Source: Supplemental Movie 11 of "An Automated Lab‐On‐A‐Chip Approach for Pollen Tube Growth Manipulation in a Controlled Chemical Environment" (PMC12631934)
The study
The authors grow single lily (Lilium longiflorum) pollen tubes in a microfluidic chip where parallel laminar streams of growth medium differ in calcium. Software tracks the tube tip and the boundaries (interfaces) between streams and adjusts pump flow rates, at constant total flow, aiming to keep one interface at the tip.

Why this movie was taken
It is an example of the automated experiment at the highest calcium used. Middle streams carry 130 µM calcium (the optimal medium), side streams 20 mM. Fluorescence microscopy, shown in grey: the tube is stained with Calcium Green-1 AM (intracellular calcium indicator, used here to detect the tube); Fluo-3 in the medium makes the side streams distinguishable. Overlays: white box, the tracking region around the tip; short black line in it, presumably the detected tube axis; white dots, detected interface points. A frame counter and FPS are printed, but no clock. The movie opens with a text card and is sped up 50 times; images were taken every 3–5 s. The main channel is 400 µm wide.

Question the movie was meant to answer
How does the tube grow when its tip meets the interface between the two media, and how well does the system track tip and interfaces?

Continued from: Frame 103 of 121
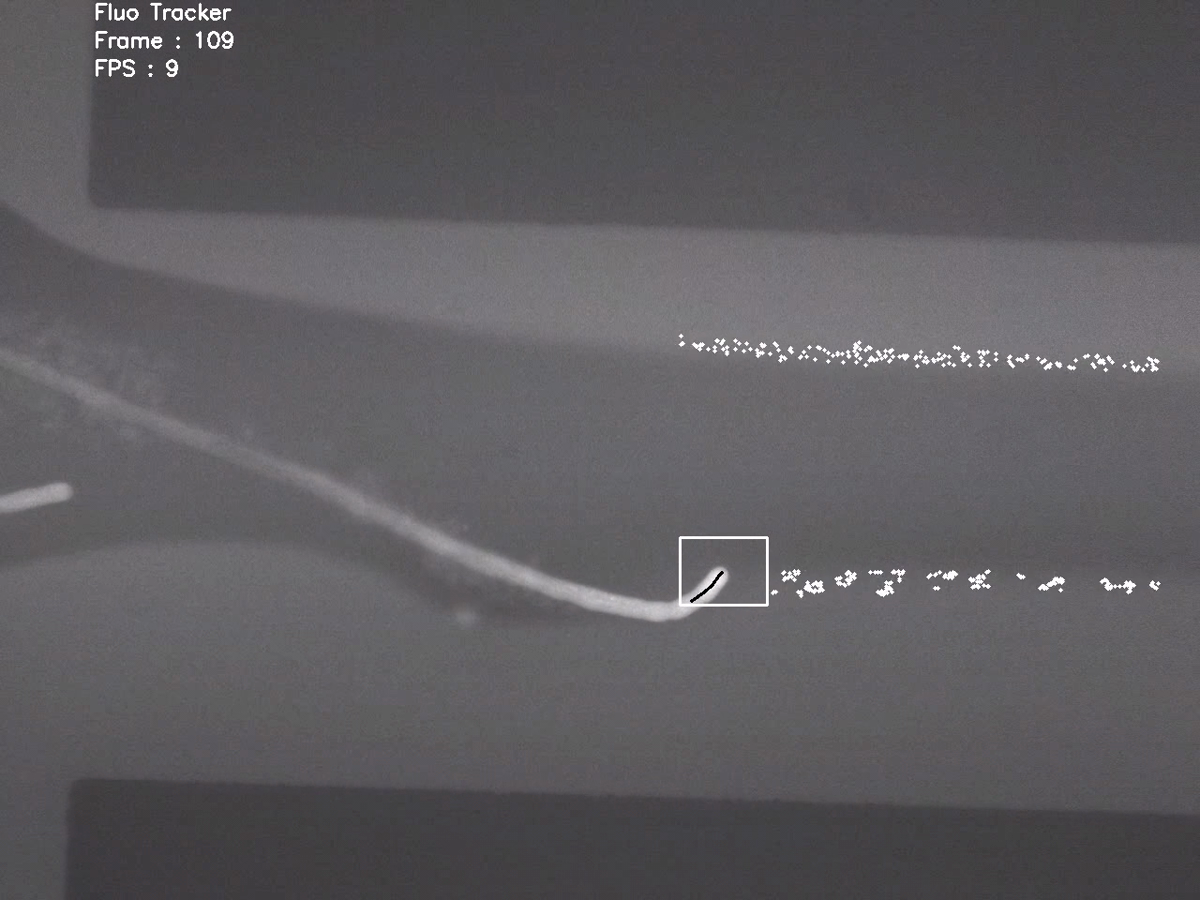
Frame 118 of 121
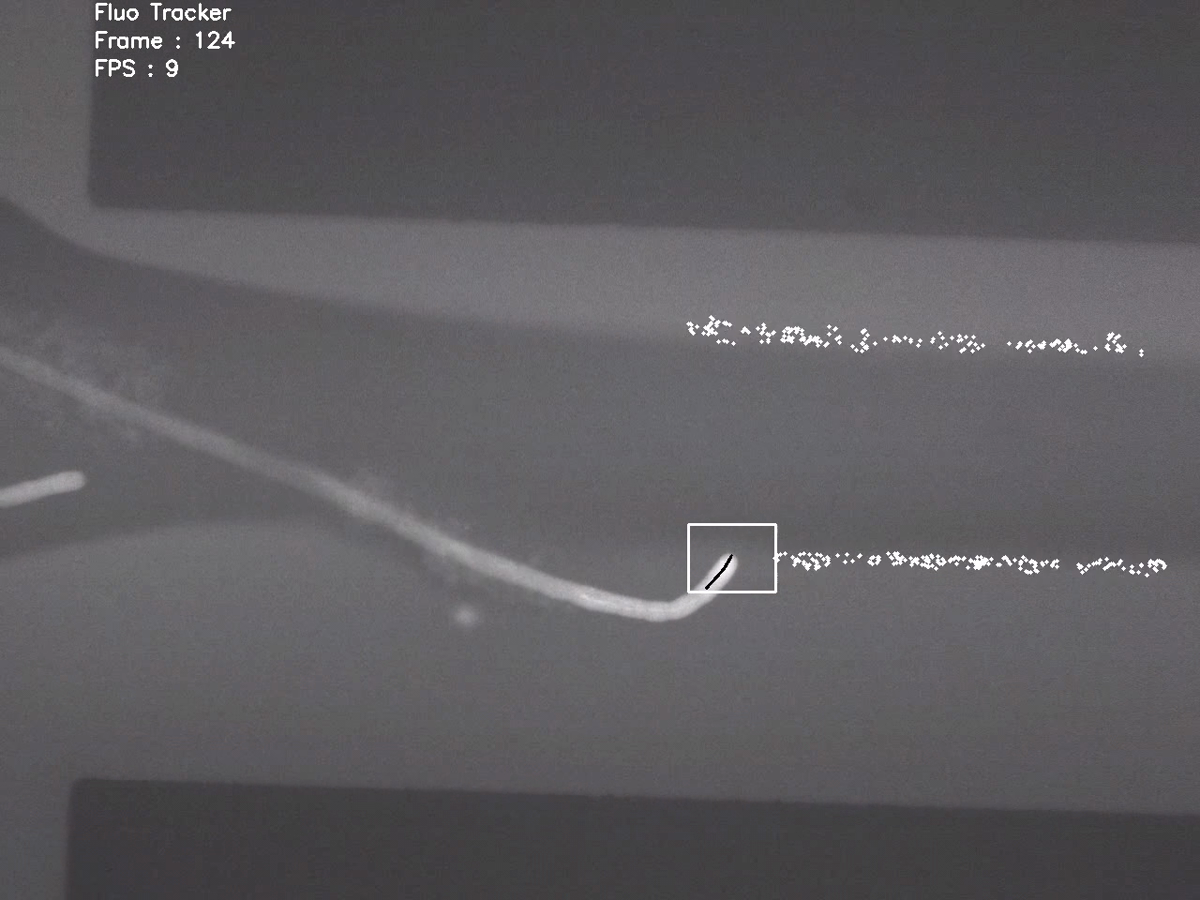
The pollen tube keeps growing away from the 20 mM stream, steering only slightly further: its newest wall lies at roughly 55-60° to the channel axis. The tip added about 11 µm (very roughly 9-15 µm/min), without swelling, so secretion and wall yielding probably remain balanced. The upstream tube lengthened by about 9 µm, so there is still no sign that high calcium slows the turning cell. That upstream tube was also shifted bodily sideways by about 6 µm within one image, without bending; the turning tube's shank stayed still at that moment, so its own curve is growth rather than such a push.

The nearby interface first caught up quickly and then stayed within about half a tube width of the tip, ending almost level with it. The opposite interface retreated, so the 130 µM stream mainly shifted sideways, and tracking is now good.

The dome probably meets a steeper gradient, yet turning has not sharpened. As the axis swings across the channel, more of the calcium difference falls along the tube than between its flanks, which might weaken the steering signal. This fits avoidance of high calcium, but one tube cannot exclude wandering. Because the tip keeps leading into lower calcium, tolerance of sustained 20 mM remains untested.

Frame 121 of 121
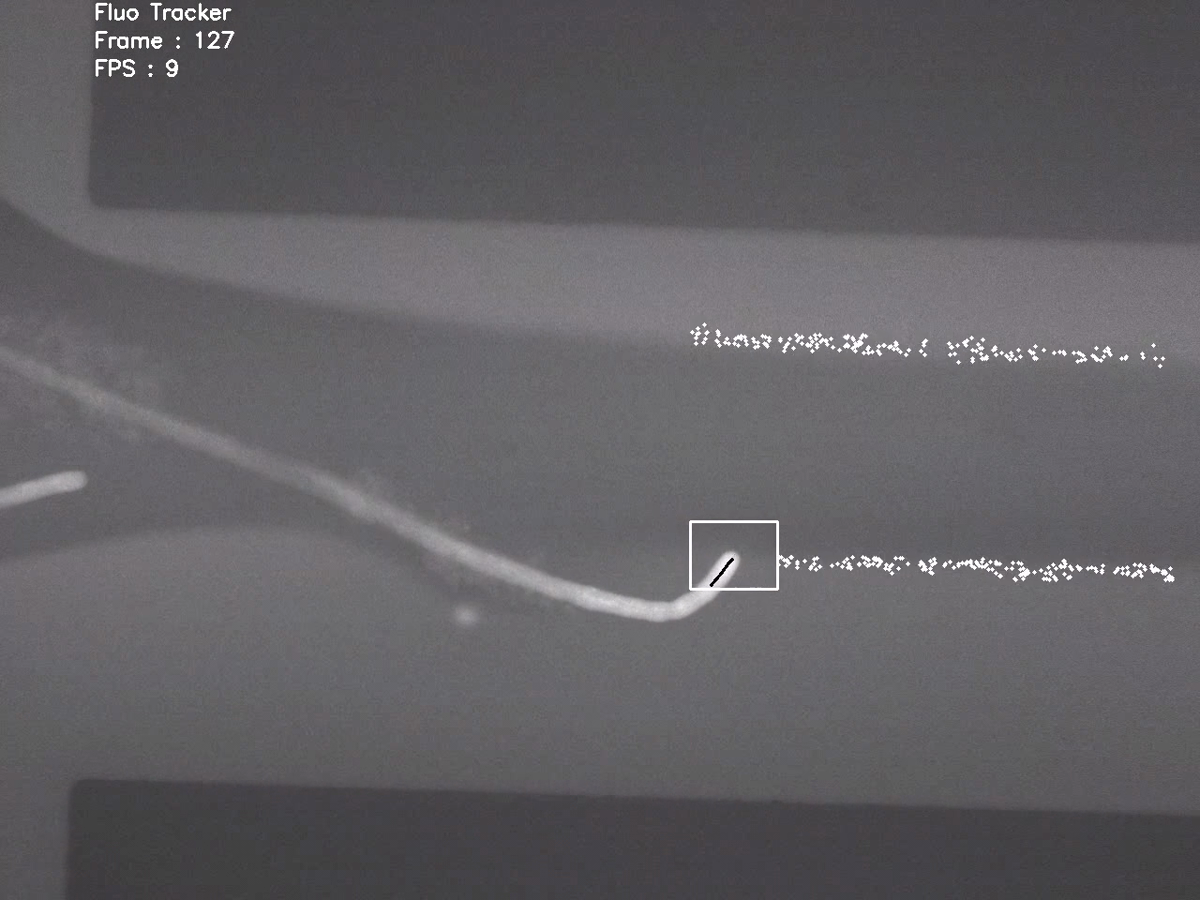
The pollen tube shows no clear change over this last stretch. Three images span only 9-15 s, so at its usual pace the tip should gain about 2 µm. The apparent advance is about that or less, too little to distinguish from detection jitter. The dome stays smooth and unswollen on the same heading, so there is no sign of arrest or bursting. The 130 µM stream drifted back a few µm toward the nearby 20 mM side, but that interface remains almost level with the tip.

Over the movie, this cell turned roughly 65-70°, from heading about 10° toward high calcium to heading 55-60° away, without obvious slowing. Measured from the older shank, the bend is about 80°. That fits active reorientation, probably a shift of secretion through calcium signalling and actin, better than one-sided wall stiffening. A single tube cannot prove avoidance, and neither calcium entry nor secretion was measured. Tracking worked well late but lagged or overshot during much of the turn, so the tip's calcium exposure was variable. It tolerated what were probably seconds inside the 20 mM stream; longer exposure remains untested.

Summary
The lily pollen tube elongates at its tip, where secretion supplies new wall material and turgor stretches it. After the title card (frame 1), the movie samples about 100 images (frames 21–121), or 5–8 min at 3–5 s each. The tube starts by crossing the 130 µM stream obliquely, its tip at the edge of a 20 mM stream and heading about 10° toward it. By frames 33–46 (0.6–2 min after frame 21), its newest wall runs along the boundary. By frame 61 (2–3 min) it curls away, and by frames 118–121 (5–8 min) it points roughly 55–60° into the 130 µM stream, a turn of about 65–70° on film (about 80° from the older shank). It adds roughly 70–75 µm at very roughly 9–15 µm/min, without visible swelling or bursting. A second tube upstream elongates at a similar pace. The turn requires greater expansion on the flank facing high calcium, so a shifted secretion site is more plausible than stiffening of that flank. Calcium entry and secretion were not measured.

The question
Partly answered. On meeting the interface, this tube turned into lower calcium while growing at a roughly steady pace (frames 21, 33, 61, 76, 121). That fits avoidance. The study's sister movies add support: tubes also turned back into the 130 µM stream from side streams at 2.5, 7.5 and 10 mM. In the manual 20 mM movie, one tube curved away from first one side stream and then the opposite one, which wandering explains poorly. No matched-calcium control was among the movies checked, and this turn began before recording. The tip probably spent about 9–15 s inside the 20 mM stream (frames 59–61) and grew on; sustained exposure remains untested.

The software followed the tip well throughout. Interface control was uneven: the interface lay over one tube width away in frame 46, overshot the tip by about 20 µm in frame 60 and again briefly in frame 67, lay about one width away in frame 88, half in frame 103, and almost level in frames 118–121. Points are detected only ahead of the tip, so its exact exposure is inferred.

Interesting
1. The tube kept turning while the interface retreated (frames 33–46, 76–88). The cell may retain a shifted growth site, respond with a delay, or sense a calcium gradient extending beyond the dye edge; turns a few tens of µm from the interface in the manual 20 mM movie favour sensing at a distance. Confidence is moderate. Remove the gradient abruptly mid-turn and image tip calcium, actin and secretory vesicles, with matched-calcium streams as a control.

2. The older bend probably lay in the high-calcium stream late on (frames 103–121), while the tip kept growing. Calcium sensitivity may be concentrated at the apex, although the tube could locally deflect the medium, and a dye-poor wedge does hug the shank further back until about frame 103. Confidence is moderate. Expose only shank or only tip to 20 mM and measure growth.

3. Calcium Green-1 was brighter in the distal tube than in the older shank (frames 33–121). This may reflect cytoplasm concentrated forward or higher calcium, but focus or dye loading could explain it. Confidence is low. Use a ratiometric calcium sensor with a volume marker, and stain vacuoles and callose.

